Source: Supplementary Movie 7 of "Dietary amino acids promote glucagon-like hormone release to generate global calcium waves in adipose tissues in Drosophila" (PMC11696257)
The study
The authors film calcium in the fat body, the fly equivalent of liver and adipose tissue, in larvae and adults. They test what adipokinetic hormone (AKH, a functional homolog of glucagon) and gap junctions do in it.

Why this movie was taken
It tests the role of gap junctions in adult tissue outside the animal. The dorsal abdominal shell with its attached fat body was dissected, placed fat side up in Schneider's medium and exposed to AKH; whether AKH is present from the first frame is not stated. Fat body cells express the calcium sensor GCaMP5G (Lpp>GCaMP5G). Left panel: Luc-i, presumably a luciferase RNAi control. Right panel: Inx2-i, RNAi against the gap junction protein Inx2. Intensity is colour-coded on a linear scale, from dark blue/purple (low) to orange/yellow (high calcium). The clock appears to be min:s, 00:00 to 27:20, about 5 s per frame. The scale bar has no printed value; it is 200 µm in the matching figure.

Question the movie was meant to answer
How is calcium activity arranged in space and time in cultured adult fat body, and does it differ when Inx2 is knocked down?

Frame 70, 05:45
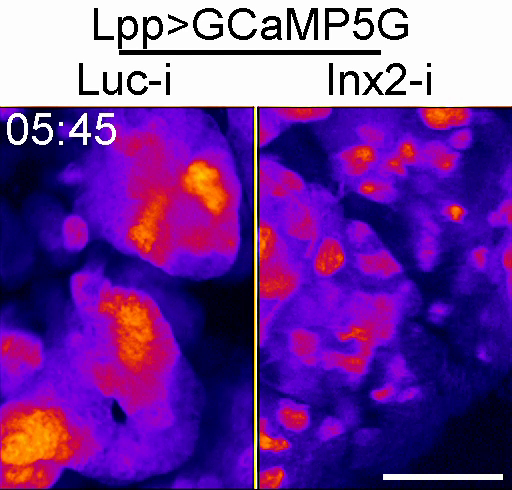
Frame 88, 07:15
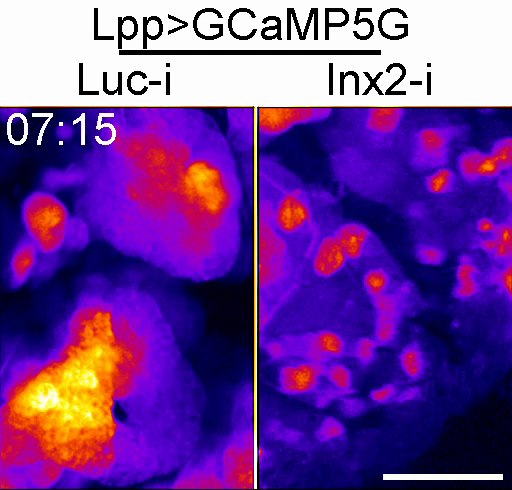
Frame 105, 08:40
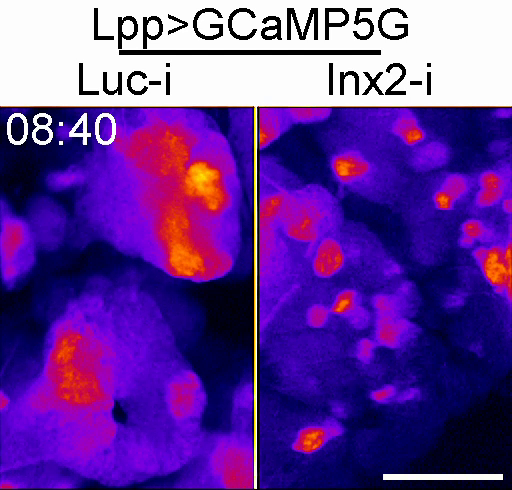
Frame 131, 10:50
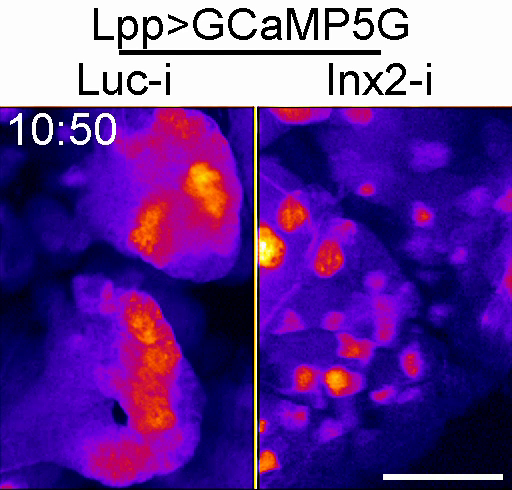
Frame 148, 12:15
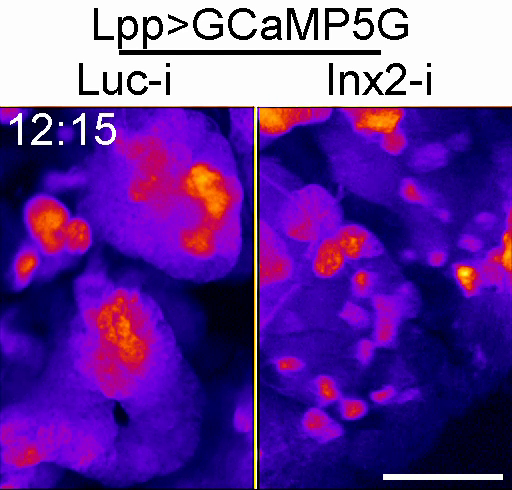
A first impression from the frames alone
The wave narrows further at the same crossing each cycle, nearly dies in the fourth, then regrows. Seen: the active zone crossing from apex to opposite flank is broad near 06:10, somewhat smaller near 12:20, a strip roughly 50 µm wide at 18:40, and a faint remnant at 24:10-24:20. It is a thin strip about 30 µm wide at 24:55, then widens and reaches high calcium by 25:45-26:40. The notes report slowing here (about 115, 160, then 190 s between peaks) but not the narrowing or near-extinction. Inference: in excitable media, slowing with narrowing followed by regrowth is typical of a wave near its minimum size for propagation. Falling coupling, incomplete store refilling or weaker stimulation could bring the tissue close to conduction block. Alternatively the wave dies and the flank fires on its own clock.

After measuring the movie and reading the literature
Fading calcium wave between out-of-step tissue zones
In one cultured fly fat lobe, a repeating calcium wave slows, narrows and nearly fades out at one spot over successive passages, probably because the tissue on the two sides pulses at slightly different rates and drifts out of step; the cause was not tested.

Limits first. This is one crossing in one control lobe, seen five times. No second example was found: the other movies opened have too few cycles. No perturbation tests the cause, and the predicted dropped wave lies beyond the end of the recording.

The observation holds. Over the same 66 um the wave takes 11, 14, 21, 28 and 35 frames in successive passages, and width falls from about 100 to about 60 um, though not further after the fourth passage. The smallest connected active patch falls from about 12,400 to 2,100 um2, at frame 296. In 7 of 7 upper rows relative amplitude at the weakest column falls from 0.73-0.87 to 0.34-0.47. Focus and bleaching do not explain this.

Two things limit the first reader's account. In the 5 lower rows amplitude is lowest in the third passage and higher in the fourth, so it does not fade everywhere each cycle. And regrowth on the left flank is usual.

The suggested cause, a wave close to its minimum size, is possible but not the best fit. In the upper rows (y 184-214, 6 of 6) the right side repeats every 66-71 frames and the left every 74-76, so the lag grows each time while each side stays steady. The change of rate is abrupt, over 15-20 um, and the delay gathers there (3, 4, 8, 19 frames per 6.6 um). A pulse of fixed duration must then look narrower: speed times duration predicts 113, 76, 57 and 45 um, close to measurement for the middle two passages only. Amplitude is lowest when the sides are near opposite phase. At frames 296-298 the old strip fades as a new patch starts, near the reader's own alternative that the flank has its own clock.

Evidence against: further down the left side intervals lengthen (70, 76, 85 and 66, 83, 88); left pulse duration grows; across the panel only 32 of 119 pairs with growing lag lose amplitude, against 29 of 2,029 with stable lag; unequal-period pairs as a group show no loss (median 1.02). A growing delay is also arithmetically a longer period, so local conduction slowing remains a real rival.

The source paper reports local gap-junction-dependent waves, not this sequence. The nearest result is the frequency step with waning amplitude in gut pacemaker tissue. What is left is a probable partial example of that known behaviour in fly fat. A recording over one hour should show a dropped wave here if drift is right; this was not tested.

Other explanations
(a) Wave near its minimum size for propagation, from falling coupling, store refilling or stimulation (about 25%, mostly as a local fall). For: slowing, narrowing, near-loss; left pulse duration and some left intervals lengthen. Against a tissue-wide decline: control-panel sites (n = 55) have early/late periods 69.6/71.2 frames and amplitudes 135/137; lower rows of the same crossing are weakest at c3 and recover by c4 in 5 of 5. A local fall is not excluded. Settling test: gap-junction, SERCA or store-entry block; cannot be run here.
(b) Re-entrant wave slowing each lap round the hole (under 5%). Against: right flank keeps 66-69 frames while the left keeps 74-79, so the left cannot be driving each right beat.
(c) Left flank fired by the far-left zone. For: far left leads at 79 vs 92 and 165 vs 171, and peaks with it at y=285. Against: it lags in c4, 254 vs 249; intervals 85-92 vs 75-79. It may raise left-flank brightness in some passages, so not wholly excluded.
(d) Focus, drift, bleaching, display (under 5% as sole cause). Against; they cannot produce a growing lag.

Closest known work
Nearest: PMC7494877 (opened), gut pacemaker cells coupled by gap junctions. Same: a frequency step, amplitude waning at the step as phase lag grows, then a dislocation; phase-wave speed falls as lag grows. Differs: contraction rhythm of seconds over many beats. What is left as new: the waning half of such a sequence in a hormone-exposed calcium rhythm in fat tissue, one lobe, without the dislocation.
PMC4740389 (opened): model and data; locally weak coupling gives frequency steps and phase slips. Same kind of step; other tissue.
PMC9450890 (opened): fly midgut ex vivo, cell types with different calcium rhythms in one organ. Differs: by cell type, no drifting wave in the passages read.
PMC6180170 (opened): liver lobule calcium waves shaped by gradients plus exchange. Differs: no growing lag in the passages read.
PMC11696257 (opened): source paper, local waves only.
PMC5317010, PMC8601605, PMC5226819 (search openings only): disc calcium patterns; model of coupling and calcium waves.

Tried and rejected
Generalising to the whole panel: tested and weak (32 of 119 growing-lag pairs lose amplitude; median midpoint change for 207 unequal-period pairs 1.02), so the claim is narrowed to one crossing. Re-entry round the hole. Tissue-wide rundown. Focus loss. Replication in Movies 5 and 12: too few cycles. A check failed; a check returned nothing. The lowest band of a check mis-assigns c5 at the right (next wave, frame 329) and is not used; lower-row c5 values in a check may be affected likewise. My earlier statement of a unit slip in a check is withdrawn.

